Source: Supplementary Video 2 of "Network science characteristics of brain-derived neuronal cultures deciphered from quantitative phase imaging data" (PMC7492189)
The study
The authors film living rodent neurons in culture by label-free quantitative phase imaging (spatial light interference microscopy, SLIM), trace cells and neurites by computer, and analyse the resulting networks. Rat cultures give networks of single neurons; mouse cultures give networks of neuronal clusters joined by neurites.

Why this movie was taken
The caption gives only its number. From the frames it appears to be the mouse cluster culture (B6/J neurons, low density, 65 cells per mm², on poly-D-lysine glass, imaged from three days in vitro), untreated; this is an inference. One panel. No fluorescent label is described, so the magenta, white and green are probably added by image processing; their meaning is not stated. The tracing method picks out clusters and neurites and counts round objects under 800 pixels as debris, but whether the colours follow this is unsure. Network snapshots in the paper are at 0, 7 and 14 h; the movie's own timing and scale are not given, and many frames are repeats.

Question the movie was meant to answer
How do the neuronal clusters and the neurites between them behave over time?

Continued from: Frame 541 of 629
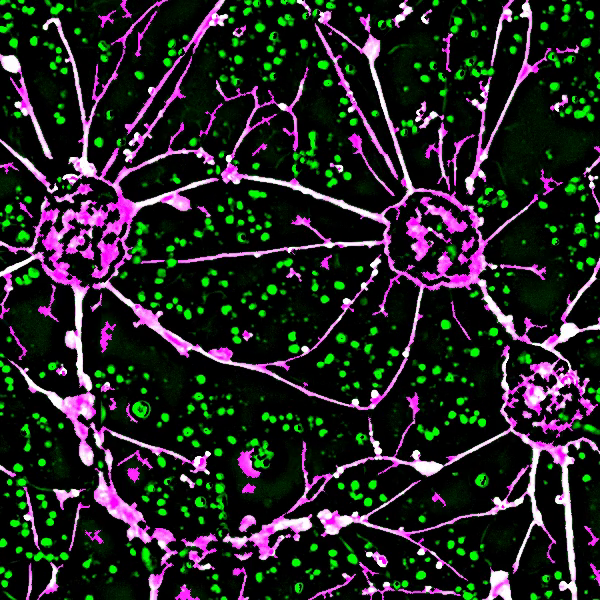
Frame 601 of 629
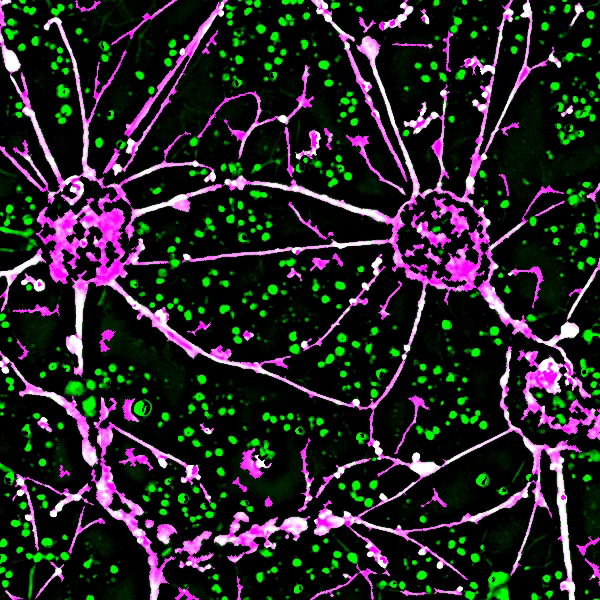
The upper right cluster is moving toward the right-hand pair again, so the earlier suspected halt was only temporary. Both sides of the cluster have shifted that way, mostly late in the interval, while the stalked soma above held still. Their cable has shortened and stays thick, consistent with actomyosin pulling along it. The middle of the arched link to the fused left cluster has dropped further, but its bow is almost unchanged and it spans a wider gap, so the link lengthened to follow the cluster rather than only losing slack.

Below it, the thin straight process between the large clusters again traces nearly to the left cluster's edge. This neurite joined the upper right cluster to the left-hand middle cluster before the left clusters fused, and it has reached the fused mass before, so it is an inherited link rather than a new one.

The broad cord at the lower bend has slimmed and again runs straight into the downward branch, separate from the cross chain, whose cells have lined up. Cells below the neck have left the network class, but bodies remain there, so no loss is shown. The soma on the left cluster's lower link has not advanced. The spur beside it peeled away and then lay flush again, so zippering there is reversible if it is the same process.

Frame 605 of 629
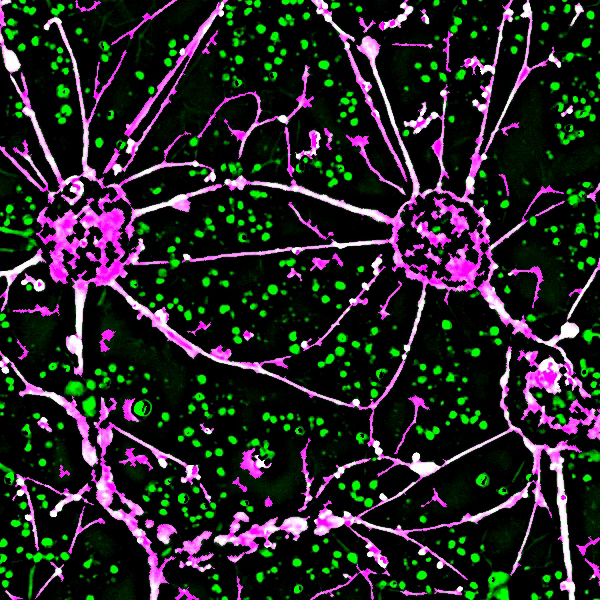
The neuronal network shows no change over this interval: clusters, cables and travelling somata all keep their places, and even the smallest twigs and tracing gaps are identical. This is the same image held on screen, as happened after each earlier step, so no new moment of the culture was recorded. It cannot tell us whether the upper right cluster's pull toward the right-hand pair has paused or whether tension in the cables is balanced.

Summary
Cultured mouse neurons gathered into fewer, rounder clusters while long neurite links joined them. Actomyosin tension in the links probably pulled the clusters, while adhesion between somata and cortical tension would hold and round them. Work on other cultures supports this: in locust neurons tension along neurites moves cells into clusters and thickens bundles (PMC3904852), and in rat neurons straight bundles between clusters were read as taut (PMC3222678). The movie shows only 21 different images, each held for 30 frames, with no clock, so these times are frame numbers and each change is a jump between snapshots.

The right-hand pair drew together by frame 31 and shared one outline by 91–181. The two left clusters closed up along a shortening cable, touched by 301, formed one oval by 361 and were nearly round by 511. The upper right cluster moved toward the right-hand pair from about 241, while the left clusters were still converging. It went steadily to 511, paused, then stepped again by 601, covering about three-quarters of its own diameter and more than halving the gap. Their link, present throughout apart from short tracing breaks, went from bowed to straight and short. The lowest cluster lost its round form between 91 and 211 and became part of a cord of cells, which repeatedly packed and loosened. Some somata travelled along links, while stalked somata mostly stayed put.

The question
The movie answers this partly. Five main clusters became three by pairwise fusion and compaction (frames 1, 181, 301, 361, 511), and a sixth, the lowest, was dispersed into a chain. Most thick links persisted, straightened, shortened or lengthened as clusters moved. The thin direct link between the large clusters is inherited: it joined the left-middle and upper right clusters before fusion. Fine twigs came and went, but shifting traces and class changes prevent any claim about growth or loss, and no main link visibly snapped. Tension is inferred from shape and motion, not measured. Rates, cell mixing and signalling cannot be read. Frame 605 repeats 601.

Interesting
First, the thick link between the large clusters lengthened by roughly a fifth between about 211 and 601, so drawing out slack cannot be the whole explanation. Its middle mostly held still until 391 as the clusters moved, then dropped, suggesting an anchor that let go. Towed growth or unwinding from the clusters could add length. The lengthening is fairly sure, the cause is not. Track dry mass along the link, label adhesions and cut it by laser to test recoil.

Second, a soma on the left cluster's lower link sat still until 151, moved inward from 181 to 481, then paused, while a soma on the neck moved outward. This suggests active, individually directed migration; moderately sure, since towing remains possible. Label nuclei and centrosomes, and use low-dose blebbistatin locally.

Third, the stalked soma above the upper right cluster stayed fixed as its cluster moved away. It may adhere more strongly to the glass, or be a different cell type; this is a guess. Stain for neuronal, glial and adhesion markers, and vary the coating.

